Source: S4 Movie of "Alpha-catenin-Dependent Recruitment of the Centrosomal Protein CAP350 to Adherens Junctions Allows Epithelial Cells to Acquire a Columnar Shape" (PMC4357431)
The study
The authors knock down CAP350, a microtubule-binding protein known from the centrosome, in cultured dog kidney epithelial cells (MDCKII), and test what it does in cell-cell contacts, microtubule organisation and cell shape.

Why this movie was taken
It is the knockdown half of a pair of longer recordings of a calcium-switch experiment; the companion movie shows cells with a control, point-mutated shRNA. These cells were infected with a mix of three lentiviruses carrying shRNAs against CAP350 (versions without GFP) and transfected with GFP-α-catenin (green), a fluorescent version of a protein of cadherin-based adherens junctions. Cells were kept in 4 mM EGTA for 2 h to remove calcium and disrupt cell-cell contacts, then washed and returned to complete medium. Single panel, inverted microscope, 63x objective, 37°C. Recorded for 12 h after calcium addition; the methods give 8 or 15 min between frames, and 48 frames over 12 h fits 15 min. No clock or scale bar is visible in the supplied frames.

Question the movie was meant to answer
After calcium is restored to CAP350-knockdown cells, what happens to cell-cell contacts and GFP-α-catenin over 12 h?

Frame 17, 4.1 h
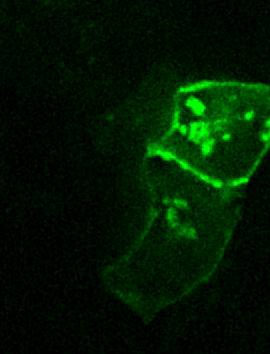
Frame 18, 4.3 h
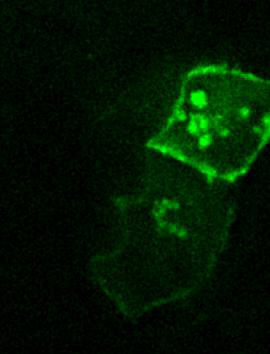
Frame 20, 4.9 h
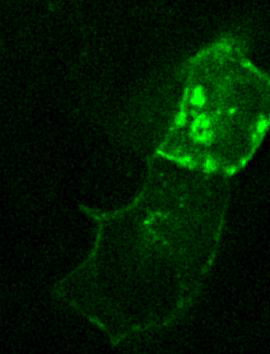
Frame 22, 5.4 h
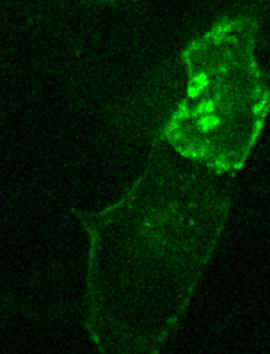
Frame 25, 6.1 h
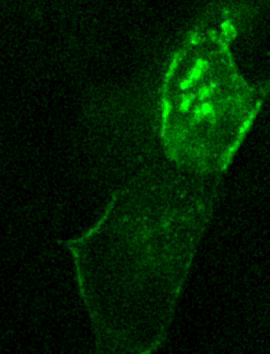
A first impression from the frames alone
Junction integrity may follow the axis of pull rather than time since calcium return. Frames: the border becomes a nearly straight line when the brighter cell's corner extends sideways along its partner (about 4.1-4.3 h, again about 8.2-9.2 h). Straight lines also appear at 11.7 h when a neighbour meets the pair at a vertex. The border fragments and blurs when both cells stretch away from each other across it (4.6-6.1 h). The notes describe assembly and loss separately; read together, they look like one mechanical pattern. Knowledge: cadherin-catenin contacts respond to the size and direction of tension. Inference: these presumed knockdown cells may be able to make a line but not resist or reorganise under pull perpendicular to the contact. Straightness would then be imposed from the corners, not a sign of maturation. This is one pair with a handful of episodes, so the association could be chance.

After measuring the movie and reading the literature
Knockdown cell contact fades, then returns
In one pair of CAP350-knockdown cells the adhesion line between them is built, lost and rebuilt over 12 hours; the loss comes while the cells elongate away from each other, but the line's straightness does not follow their shape, no force was measured, and one cycle in one pair cannot show that pull is the cause.

What cannot be tested comes first. A rule about the axis of pull needs force or stretch measurements, z-stacks, many pairs, and a control stretched equally far. None is available, and the tests that could be run went mostly against the rule.

Seen, in one border of one knockdown pair: α-catenin forms a continuous line, disappears as a line, and returns. The line-to-flank ratio is 3.1 at frame 17, 1.0 at frames 24-25 and 2.7 at frame 35, and survives moving the path ends. The dim cell's free edge remains sharp in the lost frames, so focus or bleaching is not the main cause, although the bright cell's own edge is also weak in frames 20-24. The returning line is a row of dots and short spikes at frames 27-28.

Straightness fails. The border is as straight while fading (0.989, frame 21) as when the bright cell's corner extends (0.976-0.985, frames 16-18), and less straight, 0.93-0.98, in the claimed second episode. It has no relation to elongation. The late vertex border is straight in pieces but bent as a whole.

The link between line loss and elongation is partly there. Over frames 12-36 rho is -0.65, but 28% of shifted copies match it. It is strong in frames 17-25 and 25-36 and absent in frames 12-19, when the line first builds. At the moderate ratios the control also covers, it vanishes (-0.04, 11 frames). The dim cell leaves the field in key frames, and the order of loss and elongation is unresolved.

The control pair shows no relation (matched rho 0.11), but never reaches the knockdown's stretch (1.86 against 3.97). It therefore neither confirms nor refutes a failure at long stretch, and says nothing firm on CAP350. S1 and S2 were judged by eye: a strong border in an elongated control cell that later turns jagged, and knockdown tip contacts that end as cells draw out.

A tilted contact remains a serious rival: the step widens from about 5 to 9 px in the lost frames, though similar widths later accompany a strong line.

The source paper prints this pair with arrows on this border as unstable, beside a stable control, and calls knockdown cells more mobile. Figs 2, 7 and S4 add no mechanical reading. Endothelial junctions that turn discontinuous on border retraction and recover on extension are known, as are punctate junctions on radial actin. In the fly embryo, tensile stress raises E-cadherin, opposite to the proposed rule.

The cycle is real and published; the mechanical rule is not supported.

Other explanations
(Not exclusive; the numbers do not sum to 1.)
(1) Tilted or overlapping contact. For: step widens from 4-5.5 px (fr 16-19) to 8.5-9.5 px (fr 23-26) while the dim cell's free edge stays sharp. Against: widths of 8.5-10 px return in fr 33-36 with a strong line, and 8.5 px at fr 20; separate bright dots and short spikes at fr 27-29. Single plane, not excluded; 40% as a substantial contributor.
(2) Line lost by perpendicular pull because CAP350 is missing. For: timing in one cycle. Against: shift test, fr 12-19, no force, no control stretched as far. 8%.
(3) Adhesion lost first, elongation after. For: contrast falls 3.08 to 2.23 from fr 17 to 19 while dim length goes only 155 to 170 px. Against: the bright cell's top is already moving (y 80 to 50). Order not resolved at 15 min. 15%.
(4) Display scaling, bleaching or focus as main cause. For: background jumps between frames; bright cell's edge also low in fr 20-24. Against: ratios; dim cell's sharp edge. 10%.
(5) Overexpression: bright cell has large GFP aggregates and far more label than its partner. Untestable here.

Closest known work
Nearest: PMC4357431 (source, opened): same pair, same border, called unstable. Left as new: only the association with large elongation in this one cycle, not distinguishable from chance.
PMC2845098 (opened, passages): discontinuous endothelial junctions appear as one cell border retracts and disappear when it extends back over. Like fr 19-31. Differs: minutes, VE-cadherin, stress fibres imaged, no CAP350.
PMC4661603 (opened, passages): punctate focal adherens junctions on radial actin under tension, linear ones with parallel actin. Differs: mainly endothelial, actin imaged, no CAP350.
PMC6258672 (opened, passages): Drosophila, tensile (normal) stress raises E-cadherin, shear lowers it; opposite in sign to the reader's rule. Differs: tissue, inferred stress.
PMC5379206 (abstract only): HGF weakens MDCK adhesion and raises forces pulling neighbours apart.

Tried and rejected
My earlier wording that a control pair 'stretched the same way' has its brightest line is withdrawn. With a matched ratio the control reaches 1.86 against 3.97. Of its 5 frames above 1.5, 3 have contrast 3.0-3.9 and 2 have 2.3-2.4; contrast is also 3.4-3.7 at ratios near 1. The first control ratio used the whole-pair outline, not the same measure, and the outline had gaps in some frames.
Whole-pair segmentation in the main movie: picked up a faint third cell and field edges; replaced by hand-marked tips. Straightness: no relation. Time since calcium: contrast vs frame rho 0.03, which only restates the loss and return. Lag analysis: one slow cycle. Fr 37-48 left out of the geometry test because other cells join and ends are ambiguous. S2 and S1 judged by eye.

